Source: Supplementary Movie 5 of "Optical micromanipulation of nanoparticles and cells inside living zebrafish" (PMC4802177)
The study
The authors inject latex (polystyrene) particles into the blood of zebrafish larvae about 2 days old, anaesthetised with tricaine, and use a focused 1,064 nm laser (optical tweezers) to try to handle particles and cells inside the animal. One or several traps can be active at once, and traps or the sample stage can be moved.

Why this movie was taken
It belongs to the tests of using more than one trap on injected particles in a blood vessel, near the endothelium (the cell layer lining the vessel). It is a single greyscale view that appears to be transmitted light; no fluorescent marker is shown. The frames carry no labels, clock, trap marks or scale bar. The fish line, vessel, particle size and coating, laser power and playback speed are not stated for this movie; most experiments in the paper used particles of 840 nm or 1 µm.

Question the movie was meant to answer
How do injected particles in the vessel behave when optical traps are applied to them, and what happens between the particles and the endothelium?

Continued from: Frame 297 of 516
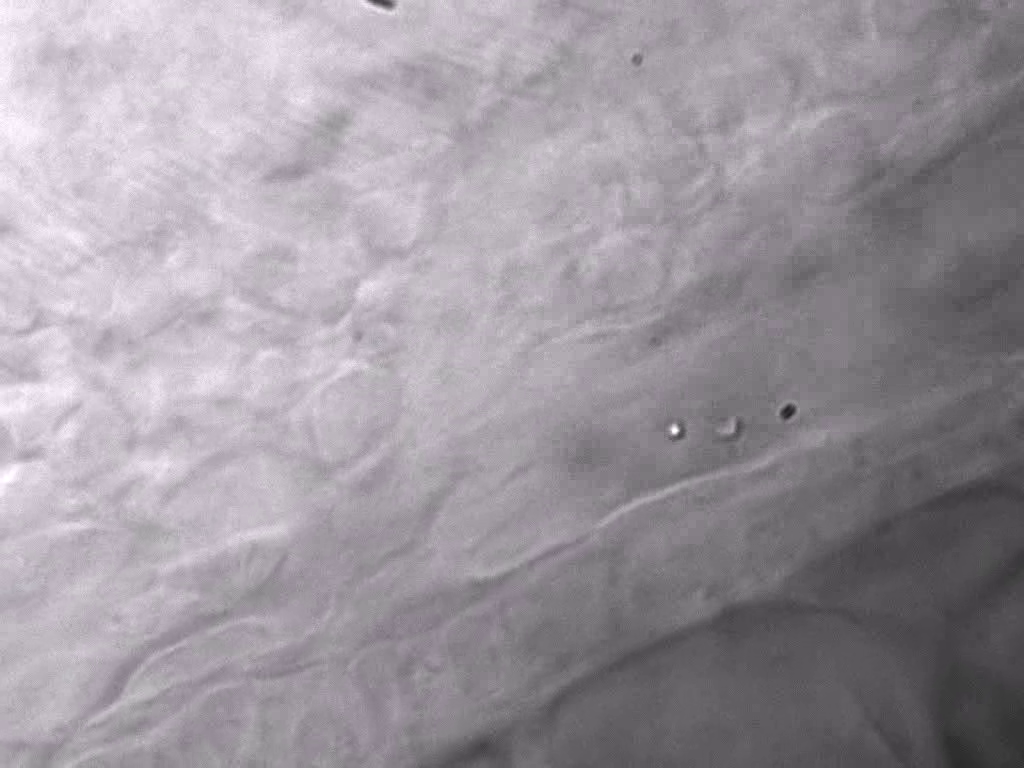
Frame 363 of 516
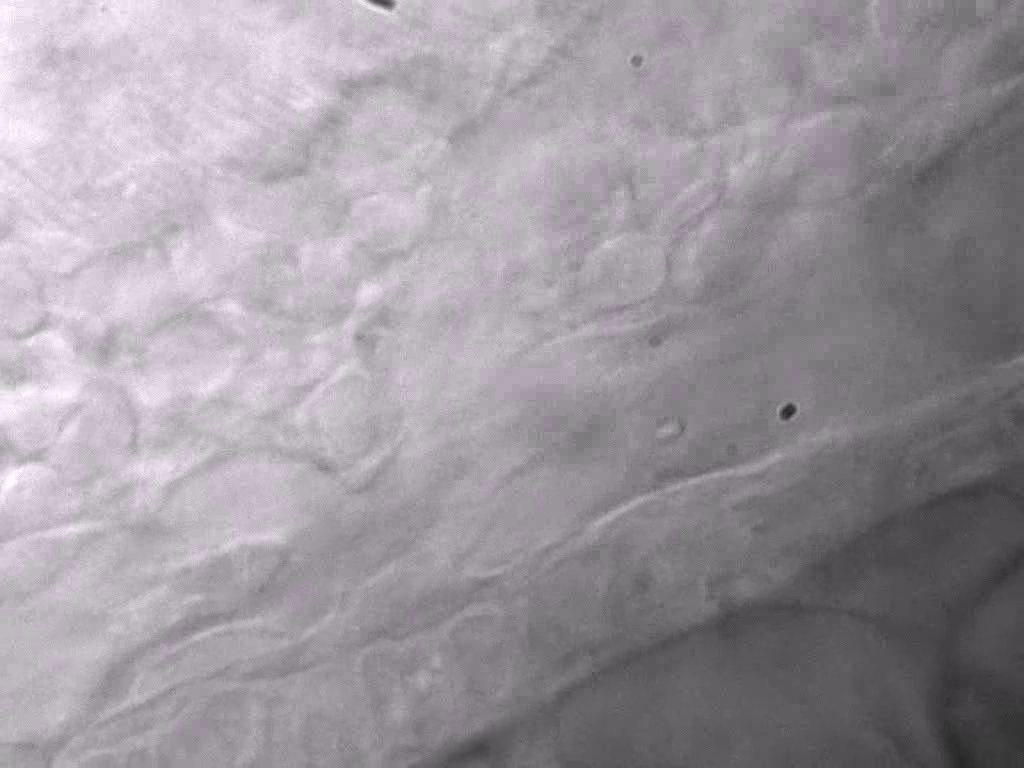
The crescent-like particle has now been brought to the presumed endothelium, giving the first apparent wall contact. It stays beside its neighbour at first, edges toward the wall by about half a diameter, then crosses roughly four diameters obliquely to the wall line. The bright-centred neighbour and tissue scarcely move, so a steered trap is likelier than shared flow. This weakens my suggestion that a surface above or below was anchoring the particle.

At the wall it remains visible but faint and drawn out, shifting only slightly along the boundary. Wall tissue probably distorts both its image and its trap. It could be pressed there by the trap or beginning to stick; without a pull away, adhesion is unproven, and contact in depth is uncertain.

By the end it can no longer be distinguished. The packed cells sharpen and the neighbour loses its bright centre as well, so the focus or fish depth has probably changed; the disappearance is not evidence of endothelial uptake.

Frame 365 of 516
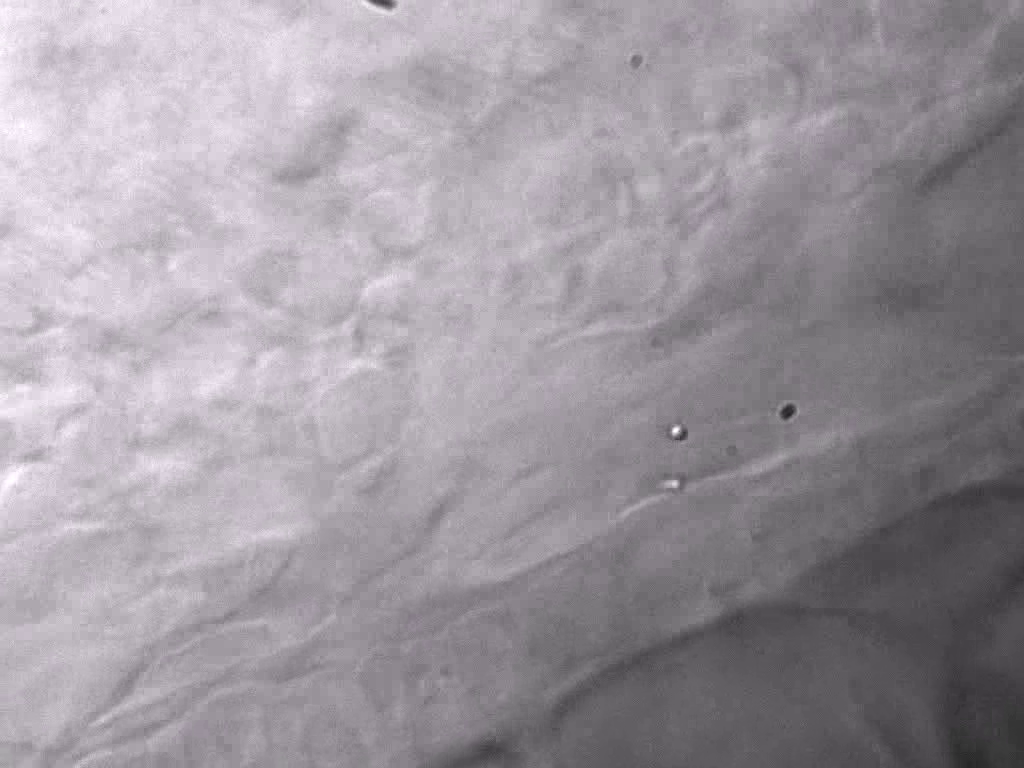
The second injected particle is still at the presumed endothelium, which supports my reading that its disappearance came from a depth change and not from uptake. As the packed cells and wall soften, it reappears as a compact, slightly elongated bright spot on the wall's lumen side. Its neighbour regains a sharp bright centre over the same steps, moving sideways by about half a diameter or less, so the image plane has returned to both particles together.

The particle has stayed at the wall or come back to it, and has not been carried away by blood. Either a trap is pressing it there or it has begun to adhere to the endothelial surface, and without a pull away these look the same. Its clearer image also suggests that its earlier faintness was partly focus, not only distortion by wall tissue. The neighbour remains about three diameters away in the plasma, clear of the wall, and offers a free comparison if both are moved next.

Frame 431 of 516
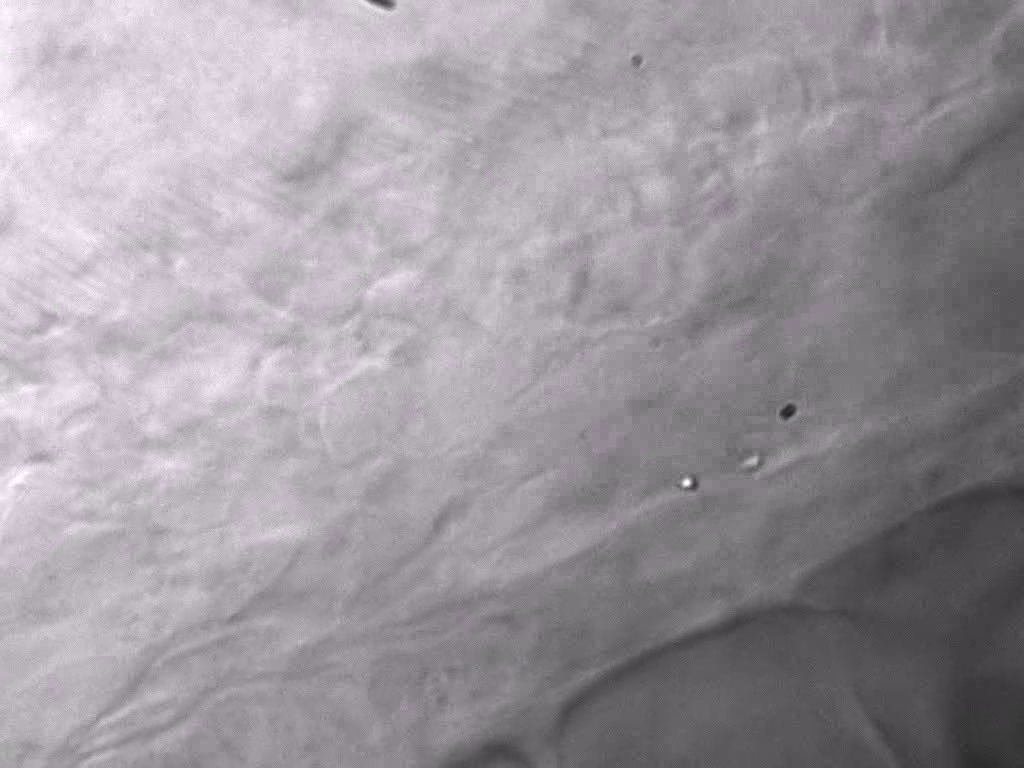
The traps now test the second particle against the endothelium, and its first apparent contact is reversible. The focal plane shifts at the start, so the particle still in the plasma turns dark and the wall-side one becomes round and sharp as the wall blurs; the plasma particle soon regains its bright centre. It then moves about three diameters, upstream along the vessel and down to the wall, where it turns faint and drawn out. It next withdraws about two diameters, becomes round and bright-centred, and ends back at the wall. A steered trap explains this better than flow or refocusing. The clean retreat argues against firm adhesion within such a brief touch, although contact in depth is uncertain.

The neighbour stays bright while this particle fades, so wall tissue or a local depth change can produce the faintness without a change of focus.

The particle that reached the wall earlier stays beside it and creeps about half a diameter along it. Roughly half of this equals the slow drift of the tissue in the same direction, and the creep runs upstream, so flow is not rolling it. A particle held in a trap would not normally follow the tissue, so weak coupling to the wall is possible, but a small trap adjustment would look the same. Neither particle shows uptake.

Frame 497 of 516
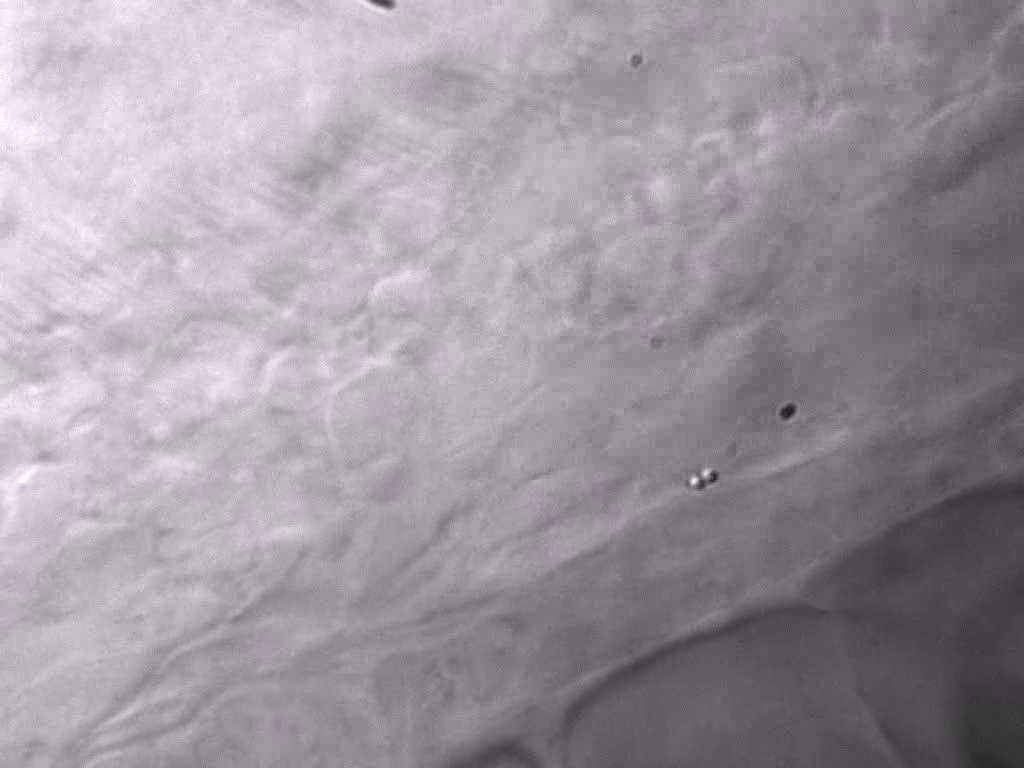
The particle last tested against the presumed endothelium comes away again, so its second, longer touch is also reversible, which further argues against firm adhesion. It withdraws nearly two diameters into the plasma, turning round and bright-centred, approaches the wall once more, then passes along the vessel to the far side of its neighbour. There it comes within about one diameter of the neighbour and separates without sticking. It returns to the first side and finally descends onto the neighbour, most likely steered throughout. It looks dark on much of this path while its neighbour stays bright, so it has probably changed depth, perhaps because the trap holds it less firmly there.

The wall-side neighbour shifts forward and back along the boundary. It advances by about one diameter, mostly in short steps as the other particle passes or is repositioned, then goes back by about half a diameter as that particle arrives. Its net advance is under half a diameter, about half of it matching slow tissue drift. Rigid anchoring is unlikely; trap adjustments or a push from the other particle fit the steps, and weak binding is not excluded. Rolling in the flow would not explain its upstream advance.

By the end the two lie side by side, apparently touching, beside the wall and both bright-centred. Traps may be pressing them together, or they may have stuck; only a pull apart would tell. Neither shows uptake.

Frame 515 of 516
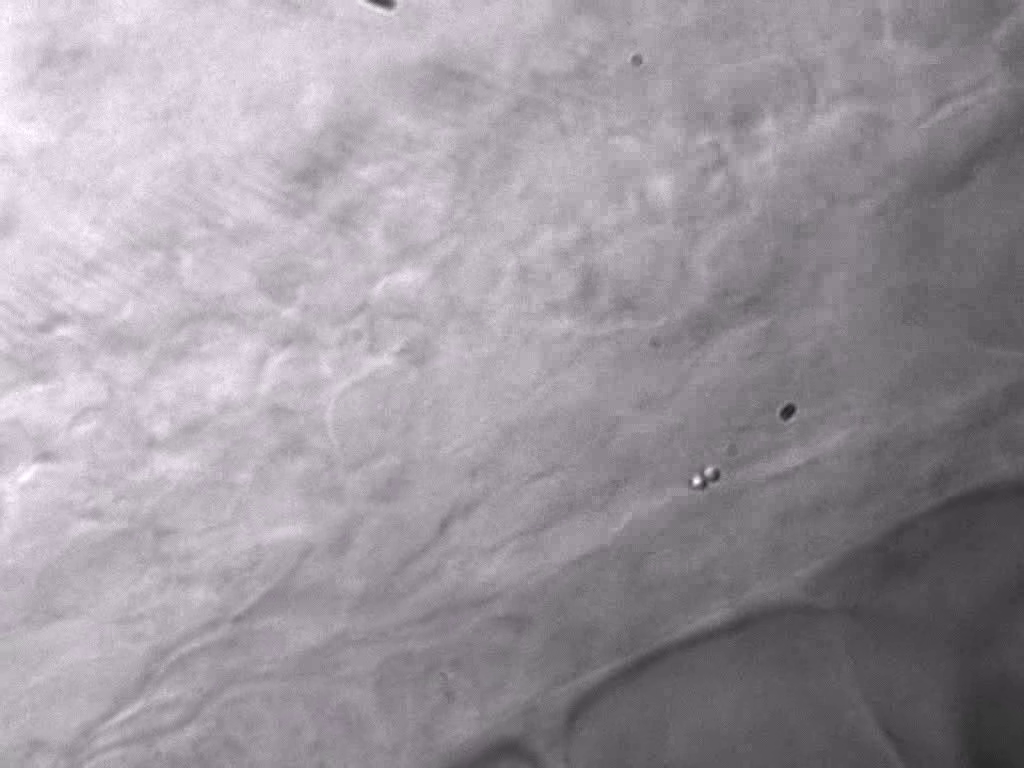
The two injected particles stay side by side against the presumed endothelium, and nothing pulls them apart or off the wall before the movie ends. They keep their place and spacing to within a small fraction of a diameter, with only a slight wobble in the tilt of the pair. That wobble is too small to tell two traps pressing them together from weak sticking to each other or to the wall.

Soft shadows still come and go in the plasma, one passing close to the pair early on. Blood cells probably continue to move at another depth without dislodging either particle.

Over the whole movie, both particles could be positioned separately near the wall, most likely by traps. The one pulled back after touching the wall came away cleanly, arguing against firm adhesion in brief contact. The other was never pulled off, so its binding stays unresolved. Neither shows uptake, though this unlabelled view could miss early engulfment.

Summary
Blood flows through this vessel: soft shadows, probably blood cells at another depth, stream along the oblique wall, turn at a bend beside the packed cells and leave on the other side of a still tissue island, by roughly eight to ten particle diameters per frame. Injected particles here are subject to drag, Brownian motion and possible binding by endothelium; traps probably override these forces. One particle is seen at frame 1. A second appears abruptly at frame 25, probably carried in and caught, and the first is moved upstream toward it and away by frame 65. The two move separately by frame 147. Between frames 147 and 225 they stay largely confined while cells stream past. Around frames 227–231 the tissue shifts in two steps but the particles stay put relative to the optics, the strongest sign of two simultaneous holds. From 231 to 297 one particle is carried past its neighbour toward the presumed endothelium and back. By frame 363 its neighbour reaches the wall, and it is still there at 365. The other particle touches the wall, withdraws and returns by 431, then leaves again before 497. Both finish side by side at the wall, unchanged to frame 515.

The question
The movie answers this partly. Particle control is fairly clear: the particles move independently (65–147, 231–297), sometimes upstream, and hold position as tissue shifts (225–231), as two steered traps would predict, although no trap marks or laser-off control confirm it. The endothelial response is less clear. One particle touches the presumed wall and comes away twice (365–497), arguing against firm adhesion during brief contact. The other stays at the wall from about frame 340, shifting a little along it, but is never pulled off, so trapping and weak binding look alike. Contact in depth is uncertain, and no uptake is visible, though early engulfment could be missed.

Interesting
The wall-side particle creeps upstream along the boundary by about half a diameter (365–431), about half of it shared with slow tissue drift, then steps forward and partly back as the other particle is moved around it (431–497). Following the tissue would fit weak tethering to the endothelial surface, but trap adjustment is equally possible, and the upstream direction argues against rolling in the flow; confidence is low. Logging trap positions, switching the trap off, and comparing coated with uncoated particles would test it.

Particles often turn dim or drawn out near the wall (231–297, 363, 365–431), once while the neighbour stays bright. Tissue probably distorts the image and trap, but contact with the wall or its glycocalyx could also push the particle in depth. The change is fairly certain, its cause is not. Three-dimensional tracking before and after glycocalyx digestion, with a labelled endothelium, could separate these.

The shadows make a hairpin around still tissue and pass without jolting the particles. The lumen may bend where tail circulation turns back, or circle a tissue island in the caudal vein plexus, where intercapillary meshes are known [PMC10706262]; the flow pattern is fairly certain, the vessel's identity is a guess. Blood cells probably travel in a different layer, perhaps leaving slower plasma around the particles; confidence is moderate. Labelled red cells and fast volumetric imaging would show their depth and speed.

